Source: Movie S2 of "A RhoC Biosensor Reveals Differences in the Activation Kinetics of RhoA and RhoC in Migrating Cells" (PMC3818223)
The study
RhoA and RhoC are very similar in sequence but have different roles in cell motility. The authors built a FRET biosensor for RhoC and used it alongside an established RhoA biosensor to compare where and when each GTPase is active in mouse embryonic fibroblasts (MEF/3T3) during edge protrusion and retraction and during macropinocytosis.

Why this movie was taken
It is an additional example of the RhoA biosensor at the edge of a MEF plated on fibronectin (5 µg/ml), for comparison with matching RhoC movies. Single panel. Colour shows the FRET/CFP emission ratio at each pixel; a higher ratio means more RhoA activation. The colour bar runs from 1 (black/purple, low) to 1.4 (red/white, high); black outside the cell is masked background. Original magnification 40X, 2x2 binning. One frame every 60 s, sequence about 30 min; the printed clock runs from 00:00:00 to 00:29:00. Scale bar 10 µm. The paper cautions that ratios in the outermost few pixels can be unreliable because of edge masking and low signal.

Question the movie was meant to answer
How is RhoA activity distributed in the cell, and how does it change over time as the cell edge moves?

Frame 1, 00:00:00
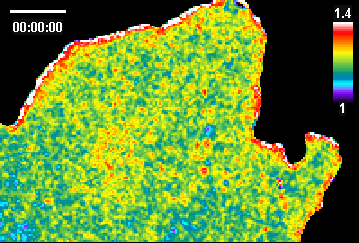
A fibroblast moves by extending thin, actin-filled lamellipodia over fibronectin, anchoring them with integrin adhesions, and pulling edges back with actomyosin. RhoA helps control both phases. GEFs load it with GTP at the membrane, GAPs switch it off, and GDI holds a reserve in the cytosol. Active RhoA drives formin (mDia) actin assembly and, through ROCK, myosin II contraction. In earlier biosensor work on fibroblasts, RhoA was active at protruding edges as well as in retracting tails, so activity alone does not reveal which way an edge is moving. The FRET/CFP ratio reports the balance of activation and inactivation at each place, and the movie asks how that balance follows edge motion.

At the start, the cell has a broad, gently curved front and a smaller lobe separated from it by a deep notch. RhoA activity is highest in a rim roughly 1 µm deep along most of the front, in parts of the flank, and around the lobe, while the interior sits at a patchy intermediate level, lowest in places deeper in the cell. The rim is probably real where it extends several pixels inward, but its outermost pixels are unreliable. One frame cannot show whether these edges are advancing, retracting or paused.

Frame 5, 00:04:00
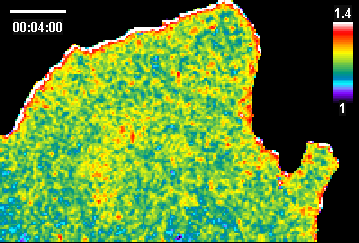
The cell is slowly pulling in much of its edge, while the outer side of the lobe near its base pushes outward. Over four minutes the far end of the front, the flank beside the notch, the notch floor and the lobe tip each withdraw by roughly 1-1.5 µm. The middle of the front holds or gains slightly, and the lobe base advances 2-3 µm, filling its concave side. Stage drift alone would not produce such opposing movements, though it could add to the smaller ones.

RhoA stays most active at both kinds of edge, which supports roles in both phases. Where the flank retracts, the active zone reaches about 2 µm inward, and ROCK-driven myosin II contraction is probably at work there. At the advancing base, active RhoA may instead support formin-driven actin assembly, but the sensor cannot show which effector is engaged. The rim along the lobe tip becomes thinner and patchier, but it varies from minute to minute. Interior activity shows no sustained change.

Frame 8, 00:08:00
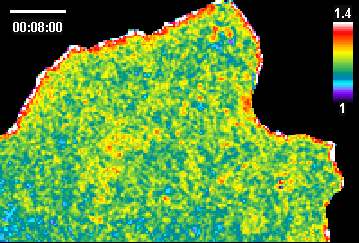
The cell now fills the notch with a fast protrusion, reversing its earlier withdrawal there. The floor advances only about 1 µm by 00:05:00, then 4-5 µm by 00:07:00, joining the lobe to the main body before slowing. The lobe's outer flank also gains 1-3 µm. Rapid branched actin assembly, probably driven by Rac and Arp2/3, would suit this sheet-like advance, but neither is reported here.

RhoA activity travels with the edge. The new margin carries a thin, uneven active rim, while the former notch floor falls to interior levels. Activation is therefore probably renewed at the moving membrane while GAPs and GDI shut off or remove RhoA behind it. Other fibroblast work found RhoA activation synchronous with protrusion; one-minute sampling cannot settle the order here.

Meanwhile, parts of the middle front retreat about 1 µm, and their active band looks broader at 00:07:00-00:08:00, consistent with local contraction. The inner flank largely stops retracting yet stays active, so activity does not track edge speed simply.

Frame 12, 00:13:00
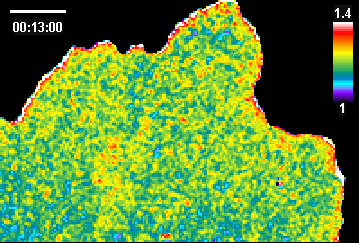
The cell now contracts the middle of its front while extending on either side. That stretch withdraws about 3 µm at a fairly steady pace of roughly 0.7 µm per minute and becomes scalloped, with two bays around a small lagging projection. The bay nearer the far flank is open by 00:09:00, the other only by 00:13:00. An adhesion or actin bundle probably holds the projection back while myosin II pulls in its neighbours, but neither is labelled. The shoulder beside it readvances by about 1 µm after retreating, so neighbouring edge segments switch direction independently.

The active RhoA band was broad here as withdrawal got under way. Its inner part thins from 00:09:00, the rim itself stays strong through 00:11:00, and by 00:13:00 the bay floors carry only a thin, weaker rim, while the projection and shoulder stay more active. This could mean activation early in contraction followed by GAP-mediated shutoff, though masking makes such thin rims uncertain.

Meanwhile, the lobe fills its outer concavity by 2-3 µm, mostly by 00:09:00, and keeps a raised zone 1-2 µm deep. The far end of the front advances about 3 µm. The cell-wide rise at 00:10:00 reverses within a minute and is probably measurement fluctuation.

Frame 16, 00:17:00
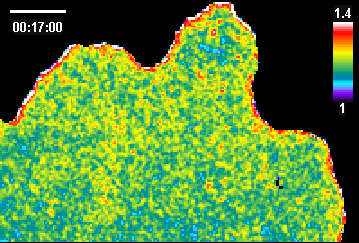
The cell keeps contracting the middle of its front, turning two small bays into one deep, smooth concavity. The lagging projection shrinks by 00:14:00 and is gone by 00:15:00, as if an adhesion or actin bundle holding it had released. Afterwards the bay floor withdraws more evenly, about 3 µm over the whole interval. Smooth concave edges often form where contractile tension pulls membrane between anchored points, which probably applies here.

RhoA remains active along this floor in a thin rim, and at 00:17:00 the rim is stronger again. This weakens my earlier idea of activation followed by shutoff: RhoA is probably being renewed as the edge moves, though the rim is near the masking limit. Inside the broad protrusion between the bay and the far flank, a low-ratio patch recurs in every frame, shifting by a few micrometres, and at 00:17:00 a small high spot lies near it. Locally low RhoA activity is possible, but a vesicle or ruffle moving between the two exposures could leave the same trace.

Elsewhere, the lobe's outer flank pulls in by about 1 µm while its filled notch side gains slightly; both stay active, so RhoA still does not predict direction.

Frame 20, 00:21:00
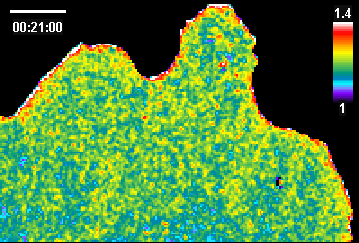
The cell keeps deepening the bay in its front, but more slowly than before: the floor withdraws about 2 µm in four minutes, in uneven steps, with almost none in the first minute and about 0.8 µm in the last. The neighbouring protrusion narrows by about 1 µm near its tip and by 2-3 µm farther back, mostly from its bay side, while its tip hardly moves, so tension probably draws in its sides more than its anchored end. Across the bay, the outer shoulder pulls in by 0.5-1 µm and its base fills in, straightening a bumpy edge. The cell's far lateral margin, beyond the narrowing protrusion, instead advances about 1-1.5 µm.

RhoA stays active along all these edges. At the bay floor the rim is strongest at 00:18:00, after a minute in which the floor had barely moved, and it is somewhat deeper at 00:20:00, before the largest step. RhoA-ROCK signalling may lead contraction by a minute or more, but steps this small are close to the resolution of the edge, so the order is not established.

Inside the narrowing protrusion, the low-activity streak breaks up by 00:20:00, and by 00:21:00 high and low spots sit side by side. A structure moving between exposures remains the likelier reading.

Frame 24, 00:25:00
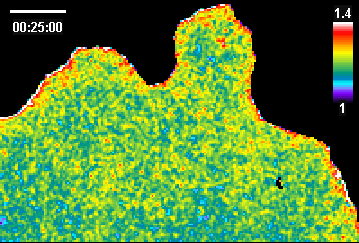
The cell's front now contracts more slowly still: the bay floor deepens by only a little over 1 µm in four minutes, more than half of it in the last minute. The outer shoulder withdraws by 0.5-1 µm, and its straight flank turns scalloped, perhaps because myosin-driven tension pulls between unevenly anchored points.

The neighbouring protrusion stops narrowing on its bay side, where the cell puts out a small bump at 00:24:00 that widens into a 1 µm advance by 00:25:00. Its opposite side pulls in by about half that, while its tip stays put. At the far lateral margin, the lower edge advances 1-2 µm as the edge just above it becomes notched.

RhoA stays active along all these edges. Beneath the advancing lateral margin, raised activity reaches a few micrometres inward, too deep to be only a masking effect. The bay rim is strong at 00:23:00-00:24:00 although its floor barely moves, then falls to about half at 00:25:00, just as the floor takes its largest step. RhoA level and contraction speed are therefore not simply coupled here. In fibrosarcoma cells, high RhoA-GTP preceded retractions (PMC8942371), and a lag like that could explain this sequence, but one event cannot show it.

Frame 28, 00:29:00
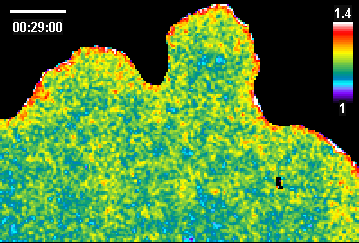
The cell now stops deepening the bay and extends beside it. The bay floor stalls, either because myosin pull and resistance have come into balance or because contraction has eased; the movie cannot tell which. The neighbouring protrusion pushes its wall 1-1.5 µm into the bay, with its lower part slipping back at 00:28:00 before refilling. The outer shoulder across the bay gains about 1 µm by 00:26:00-00:27:00 and loses it by 00:28:00. The far lateral margin advances about 3 µm or more and passes out of view, with early and late steps. Its notch fills by 00:28:00, smoothing the edge, probably through new actin assembly.

The advancing lateral margin keeps a thin active RhoA rim, with moderately raised activity several micrometres behind it. The shoulder of the lobe jumps forward by about 1 µm at 00:26:00 with a very strong rim. At 00:27:00 it holds that ground although the rim has faded, and by 00:28:00 it steps forward again. Edge movement between exposures could exaggerate such a brief signal, but a strong rim is clearly not needed to keep the new position. Along the stalled floor the rim fluctuates and is on average weaker than while the bay was deepening; along the advancing bay wall it is also weak. Over the movie, RhoA activity is concentrated at the cell margin and repeatedly renewed, without predicting which way the edge will move.

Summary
In fibroblasts, GEFs activate RhoA at the membrane, and GAPs and GDI turn it off or remove it. Other work links active RhoA to formin-driven actin assembly and ROCK-myosin contraction, so it can serve both protruding and retracting edges. At 00:00:00 this cell held its highest RhoA activity in a narrow peripheral rim around a broad front and a side lobe. It first withdrew much of its edge by 1-1.5 µm, then filled the notch beside the lobe by 00:07:00-00:08:00, and the former notch floor fell to interior activity. From about 00:08:00 it contracted the middle of its front at roughly 0.7 µm per minute, turning a nearly straight edge into a smooth bay by 00:17:00. The bay floor withdrew about 9 µm in all, slowing stepwise after 00:17:00 and stalling after 00:25:00. Meanwhile the lobe's outer base advanced about 10 µm in bouts through the movie and left the field. An active rim, uneven in strength, accompanied both movements. It faded in the contracting middle of the front, to a little over half its early strength, but by only about 15% around the cell as a whole. Actomyosin tension and actin assembly are the probable drivers, but neither is labelled.

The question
The movie answers this partly. The distribution is clear: RhoA activity is highest in a rim about 1 µm deep, sometimes 2 µm or more, above a patchy, intermediate interior, in every frame. The rim moves with the edge during protrusion (notch, 00:04:00-00:08:00; lateral margin to 00:29:00) and during retraction (bay, 00:08:00-00:25:00). Activity does not predict direction: around the margin the rim averaged about 0.11, 0.10 and 0.09 ratio units above the interior where the edge was about to retract, hold still or advance. Nor does rim strength track speed consistently: the bay rim was strong at 00:23:00-00:24:00 while the floor barely moved, and weak at 00:25:00 when it stepped back. Other fibroblast work also found RhoA active during retraction, but switched off during protrusions driven by PDGF (PMC4766498), so the link to protrusion depends on the stimulus. One-minute sampling with two missing minutes, edge masking, movement between exposures and a single cell leave timing and exact rim strength unresolved. The comparison with RhoC needs the matching movies.

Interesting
First, one stretch of front contracts into a smooth bay while the edges on either side stay put, move little or extend. Contractile tension between adhesion-anchored points could explain this. I am confident of the shape change but only moderately of the cause. Paxillin and myosin imaging, ROCK inhibition, or laser cutting of the bay margin would test it.

Second, the RhoA rim in this bay weakens and its retraction stops, yet minute by minute the two do not match, and a strong rim may come a minute or more before a step. RhoA activation may lead contraction and fall as it ends, or bleaching and a changing edge thickness may lower the ratio slowly. Confidence is low. Faster imaging, edge-velocity cross-correlation and a non-responsive control sensor would help.

Third, raised activity reaches several micrometres behind the advancing lateral margin late on, deeper than most of the rim. Activation might spread through a broad lamella there, or thinner cytoplasm and signal correction might bias the ratio. Confidence is low to moderate. A volume marker, the control sensor and local GEF depletion would distinguish these.

